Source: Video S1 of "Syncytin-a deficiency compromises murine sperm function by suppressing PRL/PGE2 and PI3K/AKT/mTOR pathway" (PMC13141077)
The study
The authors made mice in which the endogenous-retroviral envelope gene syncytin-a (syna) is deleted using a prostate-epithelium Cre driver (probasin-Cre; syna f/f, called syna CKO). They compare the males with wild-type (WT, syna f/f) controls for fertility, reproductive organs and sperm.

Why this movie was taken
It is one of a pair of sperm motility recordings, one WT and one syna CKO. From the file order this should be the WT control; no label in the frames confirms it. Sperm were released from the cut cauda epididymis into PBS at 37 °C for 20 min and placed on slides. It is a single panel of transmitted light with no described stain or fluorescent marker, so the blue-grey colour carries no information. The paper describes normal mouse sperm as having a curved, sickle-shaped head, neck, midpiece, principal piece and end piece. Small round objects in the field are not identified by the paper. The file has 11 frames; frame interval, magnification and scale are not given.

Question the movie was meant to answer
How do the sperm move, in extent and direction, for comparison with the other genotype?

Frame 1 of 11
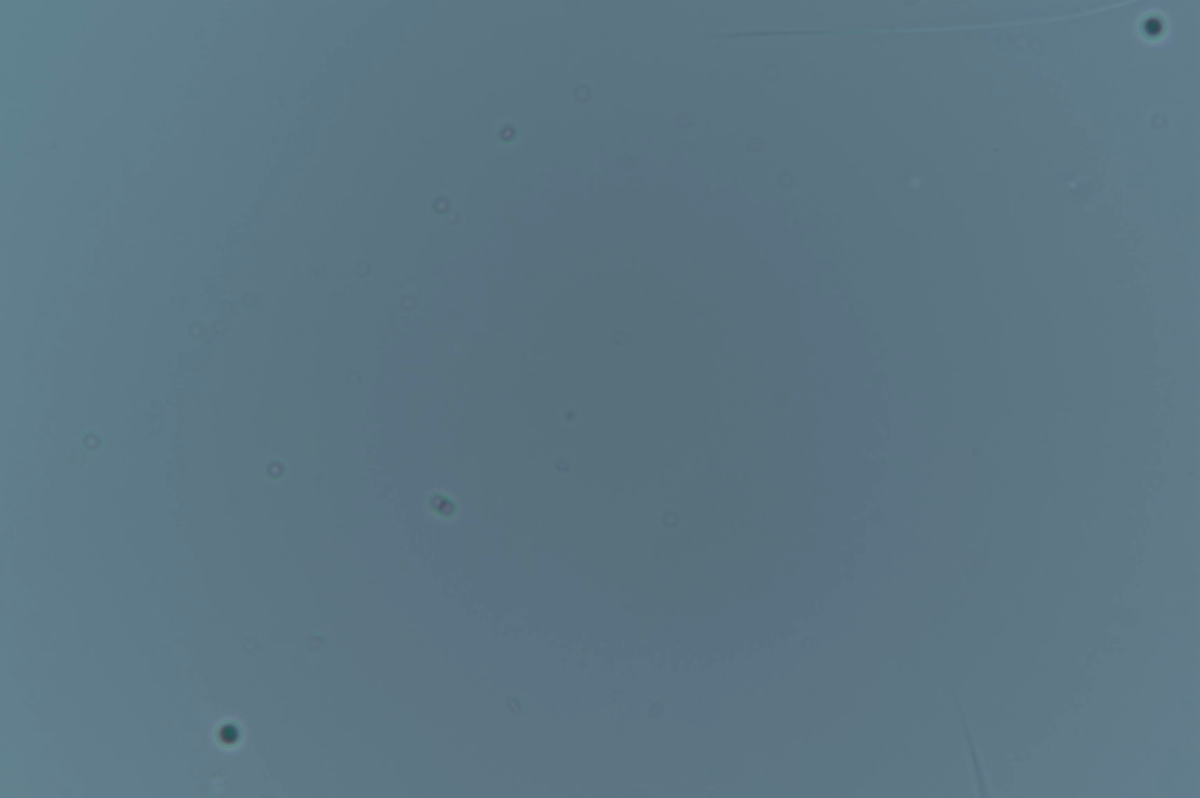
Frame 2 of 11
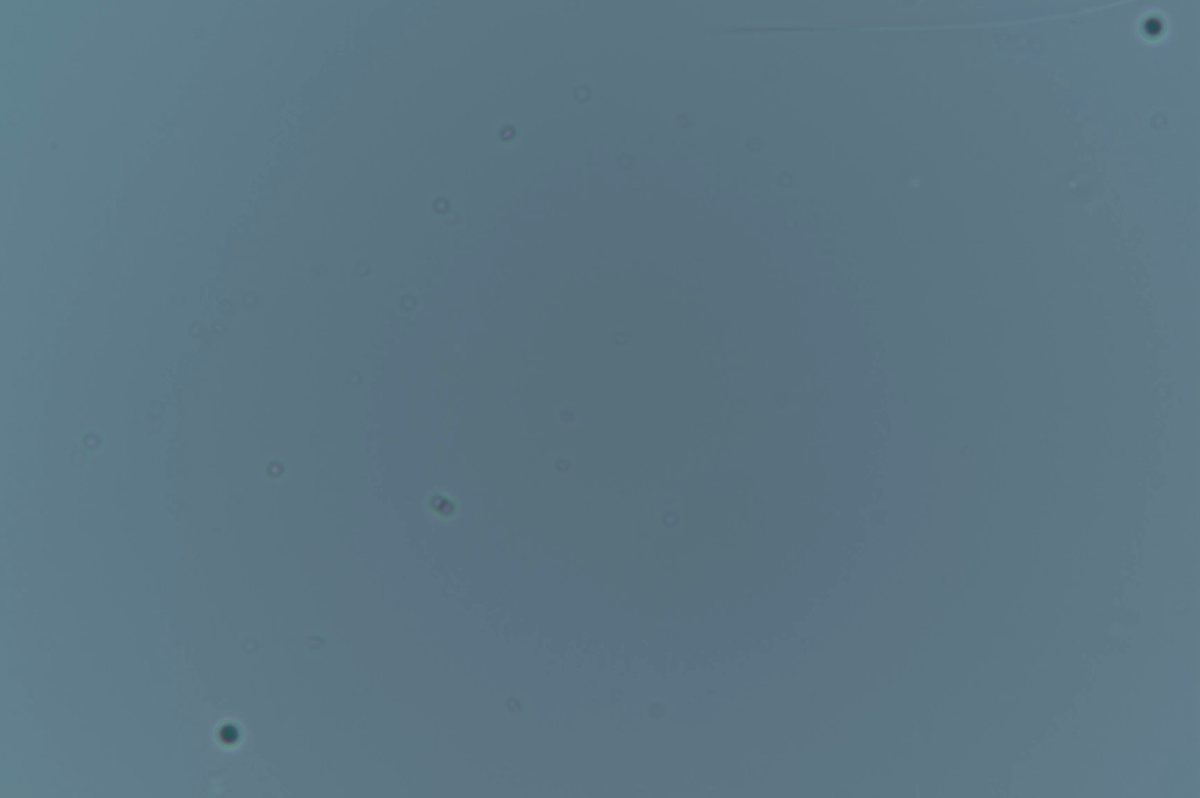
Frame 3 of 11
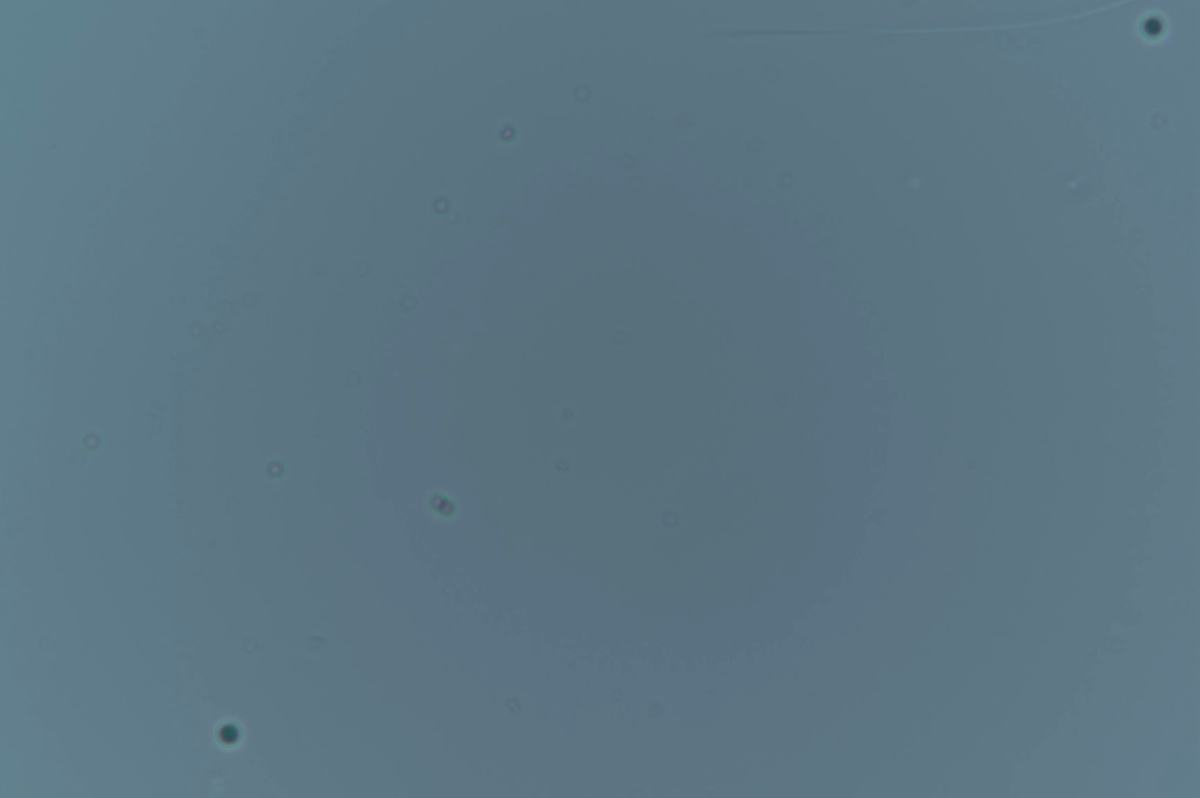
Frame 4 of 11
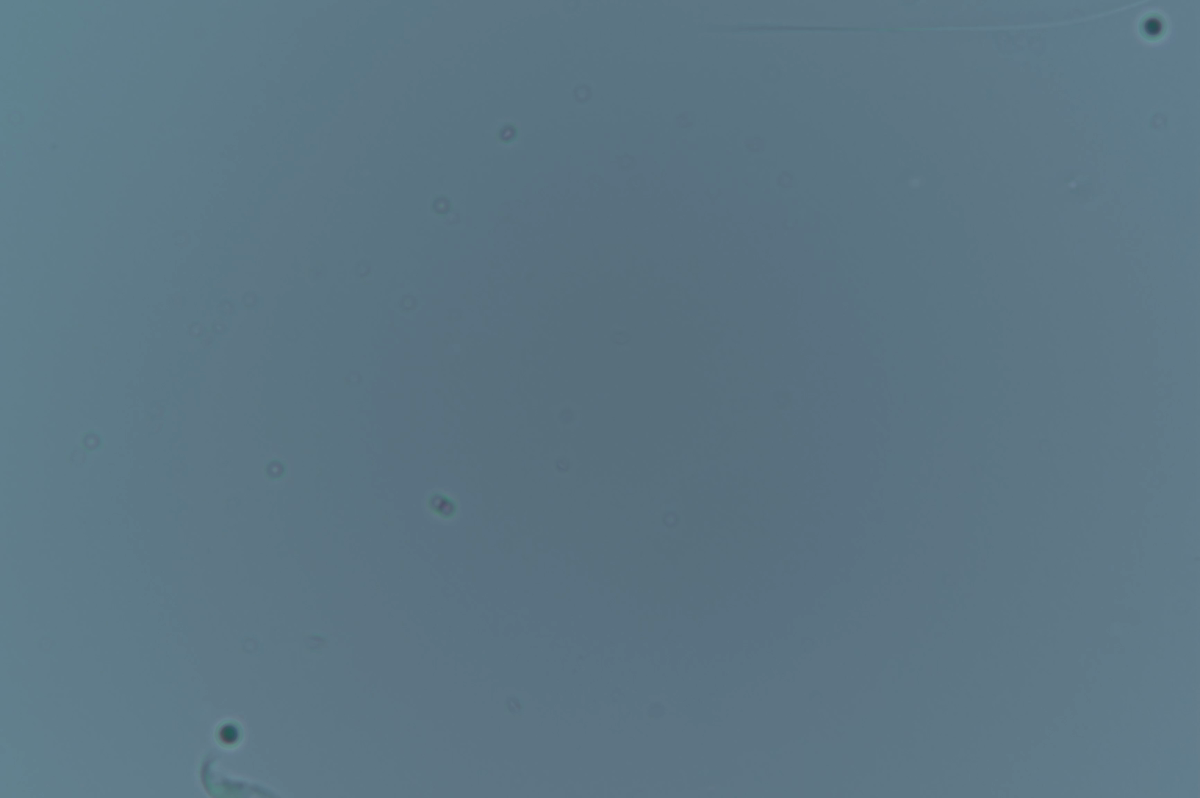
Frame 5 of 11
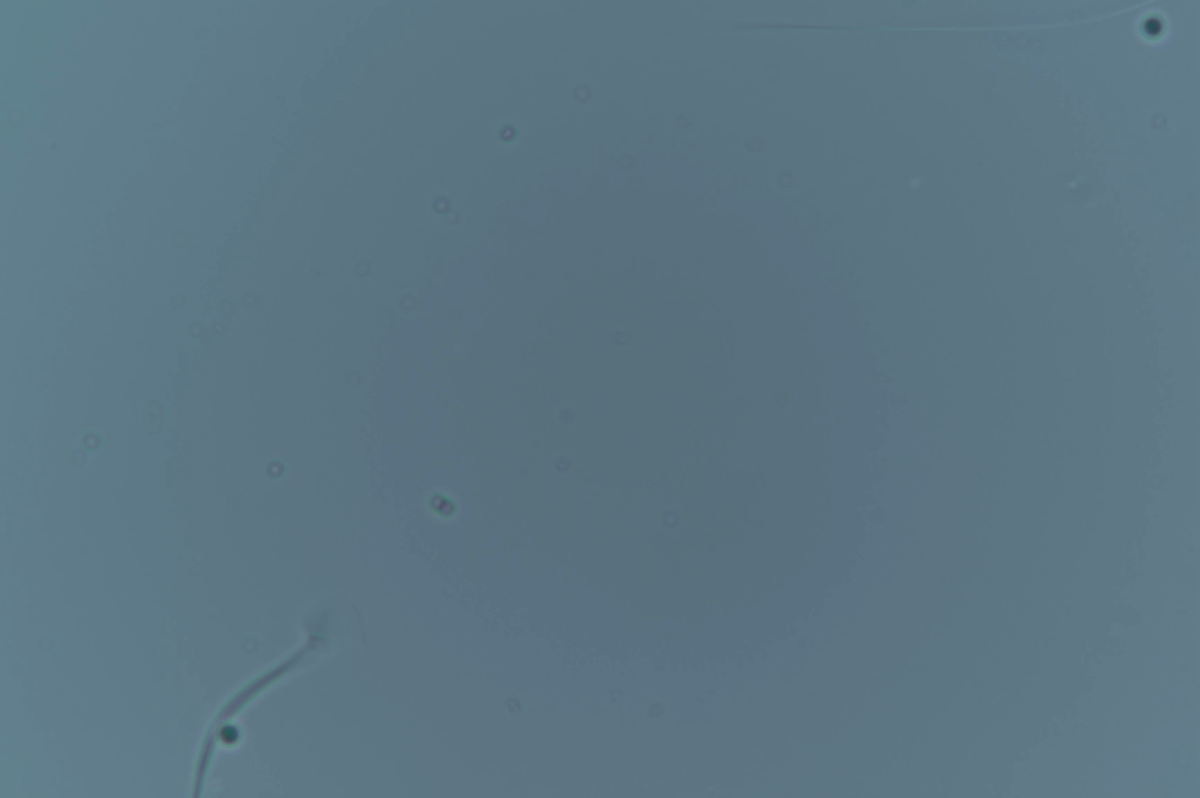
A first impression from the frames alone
The vanished first tail and the main sperm may be one cell swimming a single closed loop. Seen: the frame 1 tail leaves at the lower edge. In frame 4 a head appears far along that edge, with its shaft trailing back toward the place where the tail vanished, and the cell then turns up and across in one consistent direction. Inference: the arc of frames 5-11, continued outside the view, roughly passes both the frame 4 head and the frame 1 tail. At one to two and a half head lengths per interval, a tail about fourteen head lengths long could have had its end inside the field in frame 1 while its head was already below it. The notes left this identity open. If it holds, the movie samples one looping cell rather than two progressive cells, which changes any count and makes net displacement a poor measure of motility.

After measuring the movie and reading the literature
Curved sperm path; one-cell closed loop unproven
One mouse sperm swims a clear clockwise arc across the field, but the recording cannot tell whether the tail that vanished at the start was that same sperm, and no closed loop is ever seen.

Is the tail that leaves in frame 1 the same sperm that crosses the field later, on a closed loop? The deciding test, a longer or wider recording, is not available. The tests that could be run leave identity open and show no closed loop (0 of 1 tracked cell).

What is seen. A tail leaves at the lower right in frame 1 and is gone in frame 2. Frames 2 and 3 are empty of moving cells, and a head appears at the lower left in frame 4. There is no drift and no repeated frame. In frames 5-11 this one sperm follows a clockwise arc of 110-117 degrees, radius about 280 px.

What goes against the loop. The circle misses the frame 4 head by 84-131 px, crosses the lower edge at x 703-925 rather than 987, and the first change of heading is the opposite way. Even if the cell is the same, the matching simulations imply about 210 degrees of turning between frames 1 and 11 (inferred), which is not a closed circle.

What goes each way on identity. The frame 1 tail lies 83-156 px off the circle, but the main sperm's own tail lies up to 194-242 px off, so the proposed refuting test does not fire. Rigid back-rotation fails in 8 of 8 fit-template pairs, though its control errors make it coarse. The head path plus the hidden tail reaches 748-785 px against 762 px needed. A later simulation, anchored on the frame 4 head, reproduces the event in 900 of 40,000 draws (2.3%); an unrelated sperm does so at about 1.0% per motile cell per field. With one to two such cells per field, which I assume, neither account wins. That result moved me from favouring two cells to near even: about 55% another cell, 45% the same, 12% the same on a closed loop. One other sperm does enter at the top in frame 11.

Scope. This is one cell in one WT movie. The single partner movie holds a slow CKO cell that never leaves view and cannot test identity. Beat asymmetry and lack of rolling are not tested here.

Literature. The paper contrasts motility and direction in words only; the figures and supplement examined show no tracks. Circular swimming by non-rolling mouse sperm is established (PMC4354980). What remains is a modest caution: one short, narrow field, with net/path 0.74 for an arc, is a weak basis for comparing motility.

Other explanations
(1) Two sperm, about 55%. FOR: 1 other motile sperm enters in 11 frames; 0 of 8 rigid back-rotations fit. AGAINST: the a check likelihood does not favour it; no frame shows both cells at the lower edge.
(2) Same cell on an open curve or nearly straight run below the edge, about 33%. FOR: a check anchored draws; reach favours a direct run. AGAINST: reach is marginal; about 110 px of clear tail (273 px if the faint part is real) must leave in one interval.
(3) Same cell on a closed loop, about 12%. FOR: one-sided arc over 110-117 degrees. AGAINST: the circle misses frame 4, the first turn is the other way, no return is seen.
(4) Drift or repeated frames: excluded. Frames dropped before upload: not testable.
(5) The top sperm of frame 11 is the frame 1 cell returning: not tested; judged under 5%, inside the probability given to (1).

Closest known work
PMC4354980 (opened, passages) is the nearest: mouse sperm that do not roll swim circular paths set by beat asymmetry; orientation fixed clockwise or counter-clockwise in more than 50 cells, with a clockwise example labelled medium HSB0Ca. Same: clockwise curved path of a mouse sperm. Differs: continuous tracks of seconds, so identity and path were followed. Nothing biological is left as new here; only a caution about this one control video. Abstracts only: PMC8249298 (asymmetric planar beat gives a circular path) and PMC11809349 (rotation makes asymmetric beats progressive); PMC7136151 (Kif9-mutant mouse sperm move in circles), a check.

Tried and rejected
Circle fit with two landmarks, bootstrap, leave-one-out: fits frames 5-11, misses frame 4. Radial miss as a refuting test: rejected, the main tail misses by more. Rigid back-rotation: 0 of 8 pairs fit, but too coarse to identify a cell; controls over 1-3 frames have median errors 16-44 px, maxima 44-148 px, and end-point errors from about 120 px upwards. Reach: marginal. Same-cell against unrelated-cell simulation, added on recheck: about 2.3% against 1.0% per cell per field; depends on my priors for heading, turn and cell density, so not decisive, and it lowered my confidence in two cells. Frame interval unknown, so no absolute speed.

